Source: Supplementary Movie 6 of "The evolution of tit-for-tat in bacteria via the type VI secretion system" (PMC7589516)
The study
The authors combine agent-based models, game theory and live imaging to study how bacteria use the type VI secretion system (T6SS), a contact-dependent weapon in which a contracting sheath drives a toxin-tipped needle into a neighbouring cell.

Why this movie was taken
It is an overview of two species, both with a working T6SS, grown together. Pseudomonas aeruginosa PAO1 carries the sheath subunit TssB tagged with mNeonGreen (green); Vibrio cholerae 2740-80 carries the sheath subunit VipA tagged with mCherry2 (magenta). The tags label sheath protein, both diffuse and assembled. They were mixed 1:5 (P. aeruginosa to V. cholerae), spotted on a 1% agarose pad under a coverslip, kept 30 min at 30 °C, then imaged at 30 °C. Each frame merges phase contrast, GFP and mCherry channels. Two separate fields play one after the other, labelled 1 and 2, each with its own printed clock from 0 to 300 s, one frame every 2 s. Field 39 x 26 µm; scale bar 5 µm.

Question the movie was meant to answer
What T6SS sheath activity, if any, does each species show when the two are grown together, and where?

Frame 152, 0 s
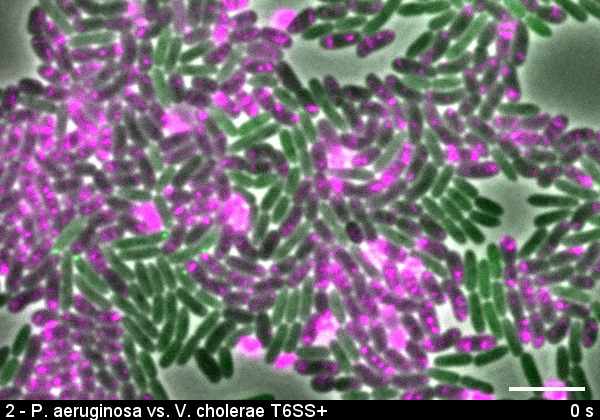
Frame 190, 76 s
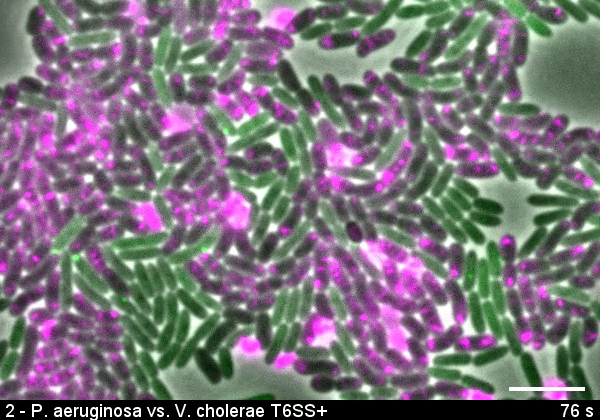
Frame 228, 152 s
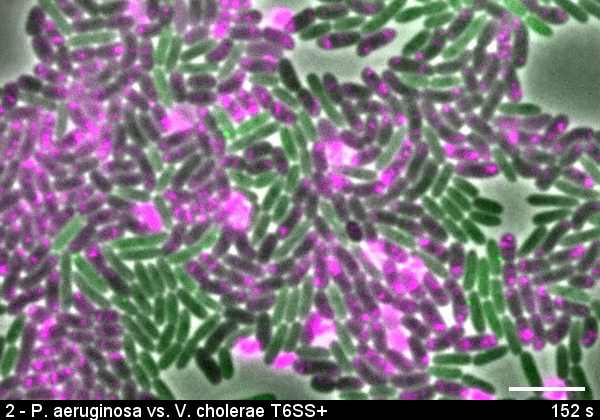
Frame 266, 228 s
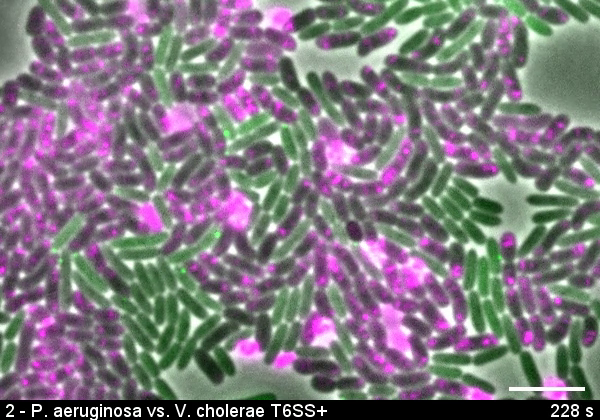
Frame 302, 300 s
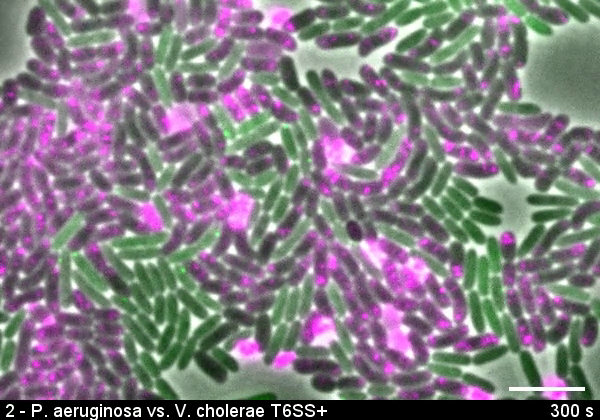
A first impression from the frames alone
One P. aeruginosa border site seems to pulse TssB several times at roughly regular intervals. In the frames, one fixed site is faint at 42 s and bright near 58 s. It is dim at 76-92 s, bright near 110 s, and weaker by 152 s. It is bright again near 162 s, nearly lost by 214 s, and bright again near 264 s, always in the same place. The brighter frames lie about 50 s apart, with one cycle missing or weak near 214 s. Known: one local injury can set off several successive assemblies in P. aeruginosa. Inference: a baseplate or TagQRST/PpkA mark may survive each firing and nucleate the next sheath after a ClpV recycling delay, giving a refractory rhythm without a new hit each time. The contact sheets sample only every 16-18 s, so regularity is not established.

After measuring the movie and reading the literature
One attacked cell fires repeatedly from one spot
A Pseudomonas cell touching a Vibrio cell lit up its weapon about four times at the same spot in five minutes, as the source paper already reports for many cells, but the timing is not a demonstrable rhythm.

When Vibrio cholerae stabs Pseudomonas aeruginosa, the latter builds its own T6SS sheath at the injured spot and fires back. The first reader saw one such spot pulse about every 50 s and proposed a surviving molecular mark with a refractory rhythm. That mechanism is untested: only sheath is labelled.

The pulsing is real at this one site. In every 2 s frame, TssB signal starts at about 38 s and peaks near 60, 115, 175 and 264 s, within 0.9 px, mostly drift. Control noise is below 1 unit against swings of tens. One neighbour varies but does not follow the pulses. The count is four in 9 of 12 settings and three in the strictest.

The rhythm fails. Gaps are about 57, 58 and 90 s; the contact sheet caught the third pulse on its rise. Autocorrelation has no side peak, and random firing with a 30-40 s minimum gap is as even in 27-43% of simulations. Of 44 kept sites in Movie 6, 15 have three or more maxima; of the five with four or more, none has interval CV below 0.25. Those 15 are more even than memoryless events, but a 36 s dead time suffices (P=0.17). Threshold choice changes 15 to as few as 6.

The best reading is repeated retaliation from one site. In the T6SS-minus control, 0 of 5 detector hits is a focus. VipA at the facing Vibrio tip is bright before the first pulse and fades, with no rise before pulses 2 and 3. Against a single hit, tip signal creeps up around pulse 4 and a new VipA focus forms elsewhere in that cell at about 160-230 s. One hit giving four replies is therefore only possible, not shown.

The source paper makes repeated firing its main experimental result: one to six per site, median two, n=500, with visibly uneven kymographs and close-ups. Earlier work saw several rounds of TssK and TssB at one location, TssK being transiently lost after sheath onset, which weighs against a simple persistent TssK mark. Later work gave a single AFM puncture and saw one to seven further assemblies at the same site, suggesting slow Fha dephosphorylation. That is most of the reader's proposed experiment.

Verdict: a genuine, already published behaviour; the added regularity fails. Only the interval distribution remains unreported in the passages read, and this compressed merge cannot separate it from a trivial dead time.

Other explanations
1. True rhythm near 50-58 s (0.04). For: two equal gaps. Against: third gap about 90 s, no autocorrelation peak, 0 of 5 sites with four or more maxima have CV below 0.25; random times with a 30-40 s minimum gap are as even in 27-43% of draws.
2. Regulated refractory spacing (0.12). For: mean CV over 15 sites is 0.34 against 0.74 for memoryless times (P<0.001; 0.006 with a 20 s dead time). Against: P=0.068 at 30 s and 0.17 at 36 s, a dead time that sheath lifetime and peak merging would impose.
3. A fresh hit before some pulses (0.3). For: tip magenta creep and a new VipA focus elsewhere in the facing cell before pulse 4; other attackers nearby. Against: no rise at the tip before pulses 2-3.
4. Focus, drift, bleach correction or compression (0.02). Against: noise 0.5-0.7 versus swings of tens, flat focus proxy; one neighbour is variable but does not follow the pulses. Compression smooths contraction times.
5. One long-lived sheath changing brightness (0.06). For: troughs 1 and 2 do not reach baseline, and a faint focus remains at 214-240 s. Against: sharp new rises at 42, 98 and 250 s.
6. Dueling with a P. aeruginosa neighbour (0.05). A map of green swing shows no second pulsing focus in the kin cells to the right; to the left, magenta changes swamp the measure, so it is not tested there.

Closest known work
Nearest: PMC7589516 (the source, opened): same strains, same phenomenon, counted at 500 sites; differs only in not testing rhythm.
PMC11881912 (opened by passages): one AFM indentation triggers a first assembly at 13 s, then one to seven more from the same site over 151 ± 99 s; suggests delayed Fha dephosphorylation by PppA. Close to the reader's proposed single puncture, but with the sheath label, not TssJLM/TssK, and in a retS mutant.
PMC6657622 (opened by passages): several rounds of TssK and TssB assembly at one location; TssK transiently disappears after sheath onset, which weighs against a simple surviving-TssK mark; without PppA the site is locked. Uses the words 'regulated periodic assembly and disassembly'; other competitor, slower rounds.
PMC11323562 (opened by passages): repeated dueling of sister cells, initiated by H2-T6SS.
Left as new: only the distribution of intervals between same-site pulses, not its mechanism.

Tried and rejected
- Focus, drift, duplicated frames: measured, rejected.
- Periodicity by autocorrelation and Monte Carlo: not supported.
- Population regularity: holds only against a null with a dead time of 20 s or less.
- 'No renewed attack' as a firm claim: withdrawn; a small tip rise and a second VipA focus precede or accompany pulse 4.
- Kin partner: none seen to the right, untested to the left.
- First-pass detection was too permissive (72-119 candidates per field, Movie 7 included); tightened to 19 and 25 in Movie 6, 5 and 0 in Movie 7; all kept sites viewed.
- Counts depend on thresholds: with stricter peaks the number of sites with three or more maxima falls from 15 to as few as 6.
- Movie 8 as positive control: multi-peak sites recovered, but 8 s sampling misses close spacings and the first one-strike example was not recovered.
- Searches for T6SS periodicity gave no direct test.

